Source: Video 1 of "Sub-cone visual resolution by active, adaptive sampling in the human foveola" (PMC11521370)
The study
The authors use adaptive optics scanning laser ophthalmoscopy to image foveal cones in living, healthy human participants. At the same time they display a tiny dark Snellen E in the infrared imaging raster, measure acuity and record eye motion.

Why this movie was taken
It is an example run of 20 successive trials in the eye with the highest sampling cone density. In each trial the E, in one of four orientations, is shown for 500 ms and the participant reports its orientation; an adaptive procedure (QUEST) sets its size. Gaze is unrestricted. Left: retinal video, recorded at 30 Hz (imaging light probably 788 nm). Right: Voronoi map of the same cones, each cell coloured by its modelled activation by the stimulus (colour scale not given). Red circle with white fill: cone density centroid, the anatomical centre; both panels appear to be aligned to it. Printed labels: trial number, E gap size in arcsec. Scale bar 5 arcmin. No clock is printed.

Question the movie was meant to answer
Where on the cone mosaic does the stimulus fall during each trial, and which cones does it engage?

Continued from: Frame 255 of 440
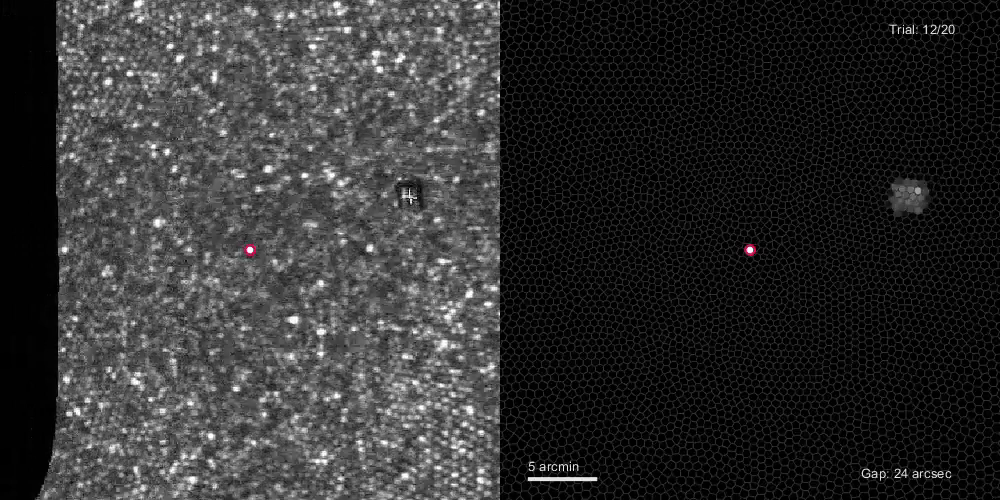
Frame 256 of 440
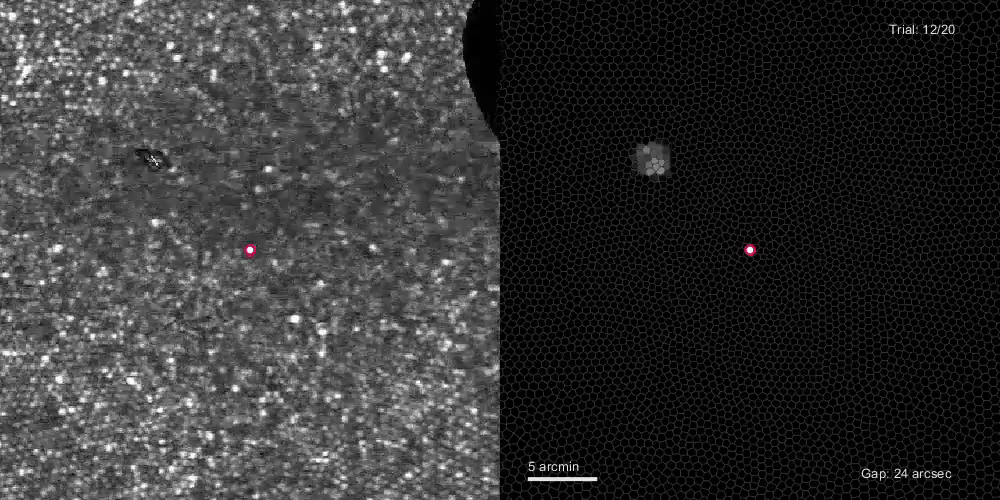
The eye completes the predicted microsaccade, throwing the letter about 19 arcmin across the foveola, roughly 40 cones, in 33 ms. That averages at least 9 degrees per second. The E bypasses the densest cones and reaches the far side, about 9.6 arcmin from the density centroid, so it moved closer by less than 3 arcmin. My expectation of a simple centring correction was therefore incomplete.

The raster's opposite edge has swung into view, and its curve shows that the eye had passed its extreme and was reversing, by at least 2.5 arcmin over a few milliseconds, just before the E was drawn. The sheared letter fits that reversal. As in trial 11, this is probably overshoot, perhaps with lens wobble, rather than a stable landing.

The cones thus received a motion-distorted E. The modelled patch stays squarish, with stronger cones lying roughly along the shear, so it may not capture the full distortion. Their renewed activation on fresh cones argues against needing build-up at one site.

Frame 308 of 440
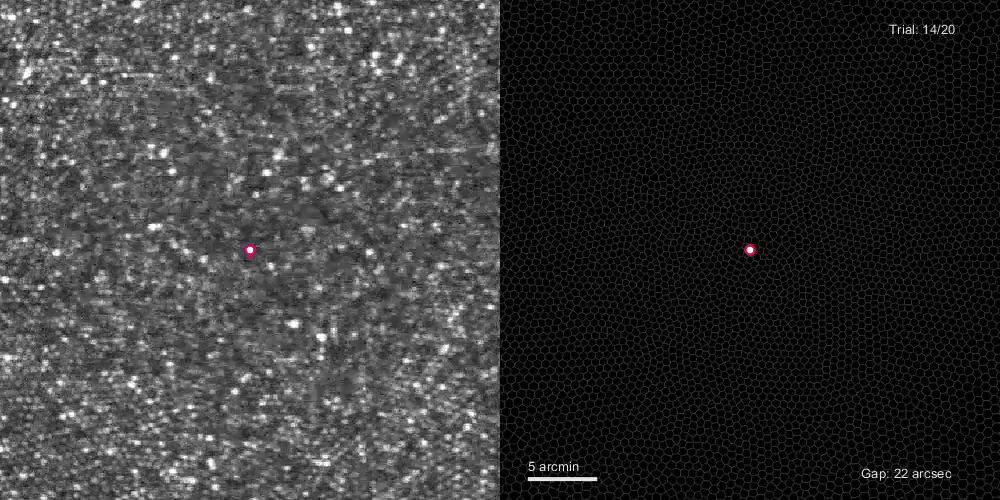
The eye finishes the microsaccade's rebound, then returns to calmer drift nearer the densest cones. Trial 12's letter swings about 4 arcmin back in 33 ms and then hardly moves for its last 0.13 s, about 8.6 arcmin from the density centroid and across the midline from where it began. The far landing was therefore overshoot, and the net gain was just under 4 arcmin.

In trial 13 the letter slips about 3.5 arcmin sideways in 0.47 s, from 5.6 to 3.8 arcmin out. Trial 14's hangs near 7 arcmin, then slips about 2.4 arcmin, mostly sideways, ending near 5.6. Both repeat the earlier habitual direction, so the outward drifts of trials 11 and 12 look like excursions around an offset locus.

QUEST lowers the gap from 24 to 23 to 22 arcsec. Trial 12 was therefore probably answered correctly despite its microsaccade, though a guess succeeds one time in four. Strokes are now finer than a local cone row, and the modelled patches show uneven clusters rather than readable limbs. The bright cross within the letter is probably a recording marker, so I should have been more cautious about limbs on the retina. With trial 14's letter gone, the model is back at baseline.

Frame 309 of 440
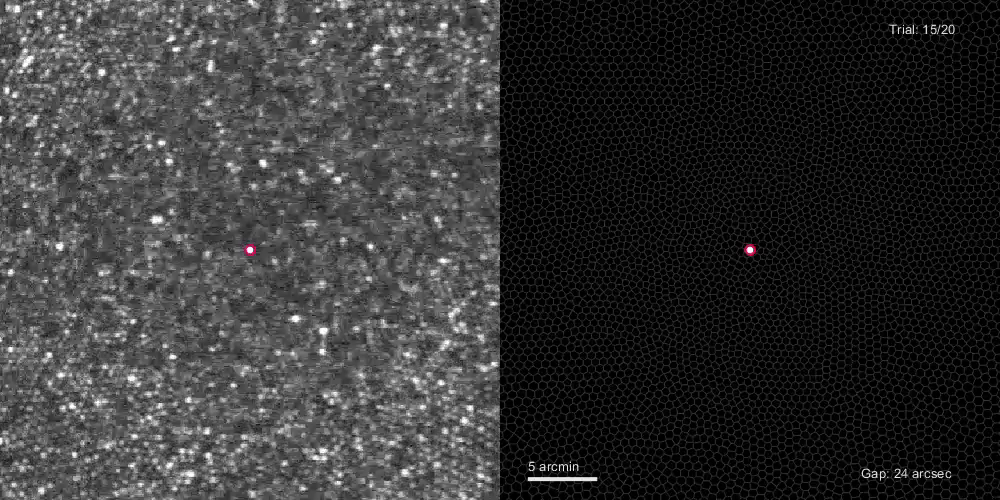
The visual system has probably just missed trial 14: QUEST raises the gap from 22 to 24 arcsec for trial 15, as it would after a wrong answer. That suits a letter whose strokes were finer than a local cone row, although optics, attention or a wrong guess could also explain one error.

No E is visible and the modelled cones remain at baseline, so the mosaic is again sampling only the raster. Neither frame shows a raster edge, so the new gaze position can't be judged.

The same cones are recognizable across the untimed pause, but those above the density centroid sit about 0.7 arcmin from their earlier places and those below about 0.4. Drift during line-by-line scanning could stretch the mosaic this way; the cones have not moved. One bright cone above the centroid has dimmed while its neighbours stay bright, probably the reflectance variation known in living cones. The densest cones are poorly resolved, so stimulus placement there remains approximate.

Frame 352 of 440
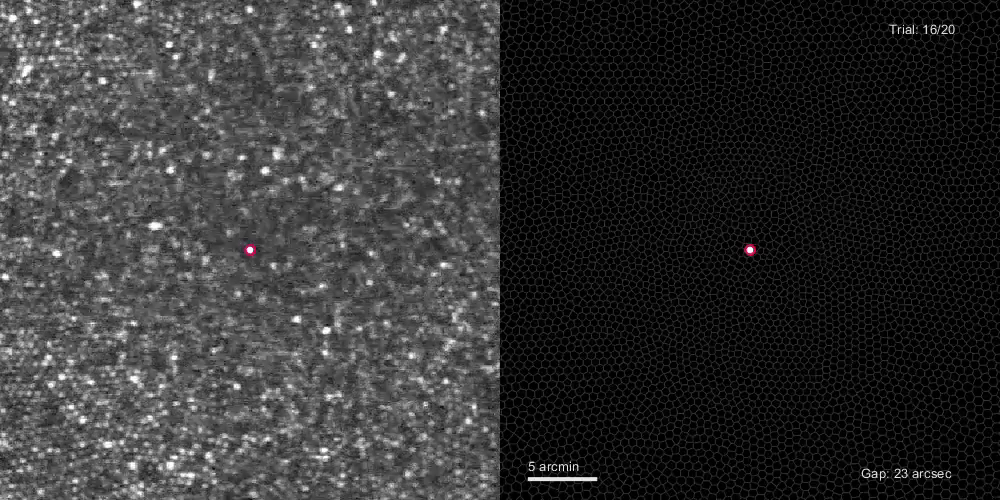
The eye keeps bringing the letter inward, but not along a fixed path. In trial 15 it slips mostly vertically, from 7.1 to 4.9 arcmin from the density centroid in 0.3 s, then turns and gives back about 1 arcmin before the letter goes off. In trial 16 it runs obliquely about 5 arcmin in 0.47 s, from 5.8 to 4 arcmin out. That is more than two letter widths, so its cones are replaced completely. No step between frames exceeds about 0.9 arcmin, so this is drift, not a hidden microsaccade. Trial 16 starts almost on the centroid's vertical midline and ends on the opposite side from trial 15, so slow motion alone can carry a letter well across it.

QUEST lowers the gap to 23 arcsec, probably after a correct trial 15. Modelled activation dips, rises and falls again in trial 15, and falls, recovers and falls in trial 16. Neither distance from the centroid nor build-up explains that; shifting alignment could.

The model is at baseline again. Upper cones are misaligned by about one cone spacing relative to trial 15's start, so stroke-to-cone matches remain tentative.

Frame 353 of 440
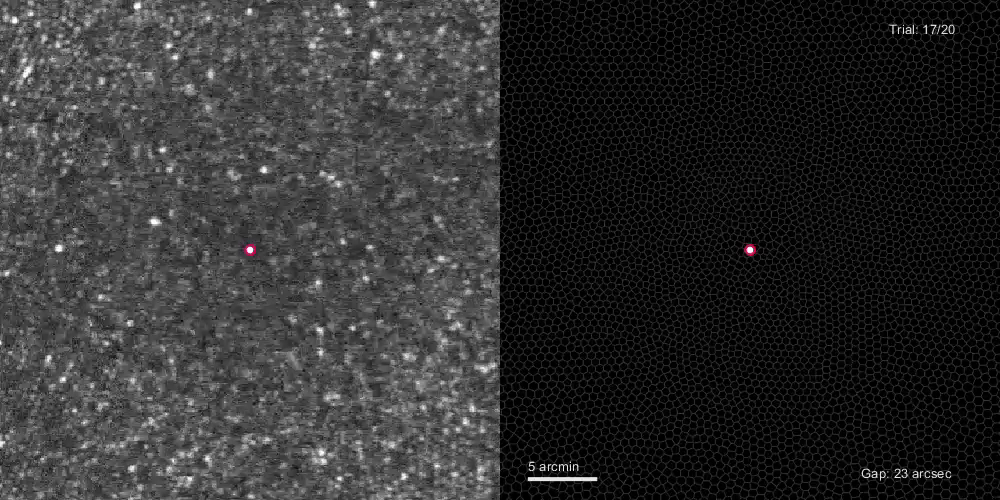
The visual system is probably working close to its resolution limit: QUEST keeps the gap at 23 arcsec for trial 17. Correct answers have so far lowered it by small steps late in the run, and probable errors raised it by 2 arcsec or more, so trial 16 was more likely answered correctly, with a change lost in rounding. That would also make my view that trial 11's unchanged gap revealed nothing a little too strict.

No E is visible, and the modelled cones stay at baseline. The raster fills the mapped area, so gaze can't be placed.

Cone reflections are weaker and less distinct across much of the mosaic, especially below the centroid, although several bright cones persist. Such broad loss probably reflects tear film, focus or motion blur rather than a change in the cones. If it is optical and lasts, it would soften the next E too, since the letter passes through the same optics. Bright cones sit within about 0.5 arcmin of their former places, unevenly, as scan distortion would produce.

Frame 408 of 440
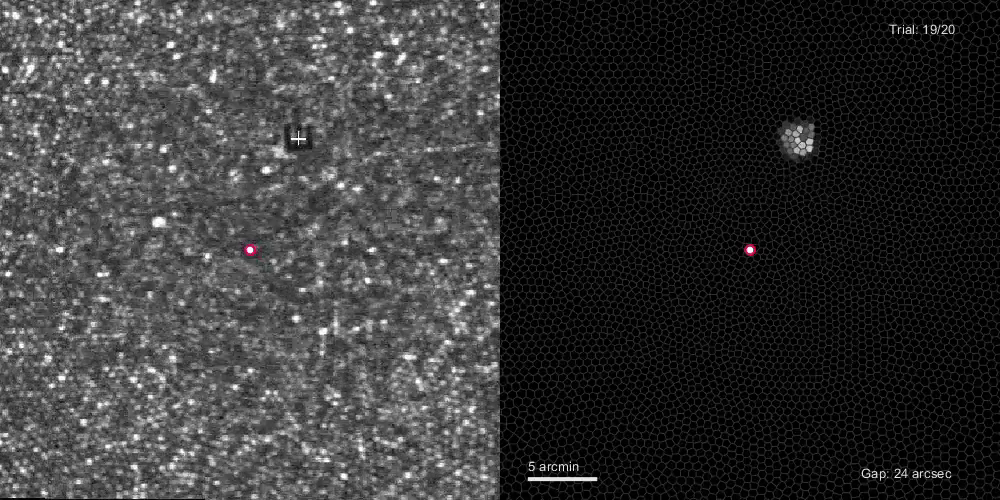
Drift carries the letter in opposite directions in successive trials. In trial 17 the E nearly holds for about 0.25 s, then moves outward, mostly sideways, ending 8.2 arcmin from the density centroid. In trial 18 it moves about 4.5 arcmin back the other way, crosses the centroid's vertical midline and ends 4.9 arcmin out. Trial 19 then lands about 8.6 arcmin out. Any habitual direction is therefore loose, though all these landings stay above the densest cones.

Modelled activation falls during trial 17's outward slip but doubles and then drops in trial 18. When trial 17's letter returns to nearly the same spot after 0.2 s, activation comes back to nearly the same level, as an effect of alignment predicts and a build-up does not. Late in trial 18 a row of stronger cones stands apart along the patch's base, probably sampling one limb, since strokes there nearly match a cone row.

Trial 17 was probably missed, because QUEST raises the gap from 23 to 24 arcsec, then holds it. Errors can thus move it by only 1 arcsec, so I was too confident that trial 16 was correct. Cone reflections recovered within about 0.25 s, supporting an optical cause for their fading.

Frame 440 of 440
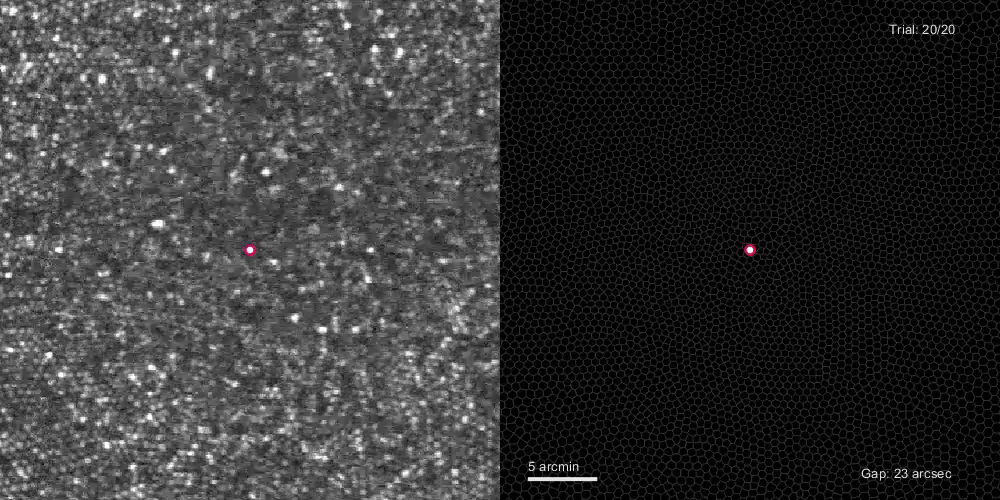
The eye ends the run in slow drift, so each E stays on a more stable group of cones. Trial 19's letter ends only about 1 arcmin from where it began. Trial 20's starts 4.4 arcmin from the density centroid, hovers near 4, then slips about 1.8 arcmin in 0.13 s before partly returning. That slip runs mostly around the centroid, so the letter gains little density. Its net shift is less than its width, leaving some cones engaged throughout.

Modelled activation halves late in trial 19 as the letter slips back to within about 0.2 arcmin of a spot it held earlier, where activation was equally weak. In trial 20 it drops, then recovers with the slip. Position on individual cones therefore seems to set the modelled strength, with shifts well under a cone spacing enough to change it.

QUEST lowers the gap to 23 arcsec, probably after a correct answer; trial 20's outcome isn't shown. Gaps have settled near one local cone row, far finer than the 60 arcsec of standard 20/20 vision, suggesting that cone sampling helps set this eye's limit. No letter settled on the centroid in any trial. The model is back at baseline.

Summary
The foveola's slender, rod-free cones sample a tiny dark E by losing photon catch where its strokes fall, while fixational eye movements continually change which cones those are. The clip lasts about 14.7 s at 30 Hz, with untimed pauses between trials cut out. Within most trials drift, at roughly 12 arcmin per second, slid the letter about 1–6 arcmin net across the cones. It usually went inward: on average the letter began 7.4 arcmin from the density centroid and ended 5.6 from it, and only trials 4 and 17 ended clearly farther out. In trials 11 and 12 outward drift was followed by microsaccades, about 12 arcmin at 7.8 s and 19 arcmin at 8.5 s, each swinging back by about 4 arcmin. No other trial shows a saccade-sized step while a letter is on.

QUEST cut the gap from 36 to 19 arcsec by trial 4, raised it to 31, then settled it around 22–24 from trial 11, near one cone row. At larger gaps, modelled cones partly traced the strokes; at smaller ones they usually formed a patch. Modelled activation rose and fell at constant gap, but when a letter returned to the same spot it usually regained the same level, so alignment with individual cones probably sets most of it. Real cone responses and the participant's answers aren't shown.

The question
The movie answers it partly. Where the stimulus falls is clear: letters lay 2.1–12.8 arcmin from the density centroid, mostly above it and to one side, and none settled on it. Frame 160 (4.4 arcmin) shows a typical offset position; the closest came late in trial 8 (frames 170–171), the farthest in trial 12 (frame 253). Drift repeatedly replaced much or all of the engaged cone set within a trial.

Which individual cones are engaged is less certain. The map names a patch, often three to six cones wide, but alignment errors reach about one cone spacing, the densest cones are poorly resolved, and activation is modelled rather than measured.

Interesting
1. Drift usually brought the letter nearer the densest cones yet stopped short of them. Other work reports consistent drift that brings the preferred locus toward an expected target, and a locus offset from peak density at trivial sampling cost [PMC12247686]. In the companion run from the lowest-density eye, letters also mostly moved inward, one to within 0.2 arcmin of the centroid, so the remaining offset is probably particular to this eye. I'm confident of the inward trend and offset, not of their cause: settling, a habitual drift direction, or a response to the letter. Varying where and when the letter appears, and comparing acuity with it stabilized at both places, would separate these.

2. Microsaccades followed outward drift in trials 11 and 12, overshooting before reversing. They may correct position error, with lens wobble adding to the overshoot. I'm sure of the jumps and rebounds, moderately of correction, and less of wobble. Many trials could relate jump direction to prior error; simultaneous tracking of pupil and retina could isolate lens motion.

3. Individual cones change reflectance independently: across the run one bright cone above the centroid dimmed unevenly while its close neighbour stayed bright, and a cone about 7 arcmin to the side, away from the letter's usual side, brightened mainly over trials 8 to 11 and stayed bright. This could reflect outer-segment renewal or interference. Persistence across trials makes scan sampling or focus less likely for the brightening one, so confidence in the change is moderate to high, in its cause low. Registered long-term imaging with phase-sensitive OCT would help.

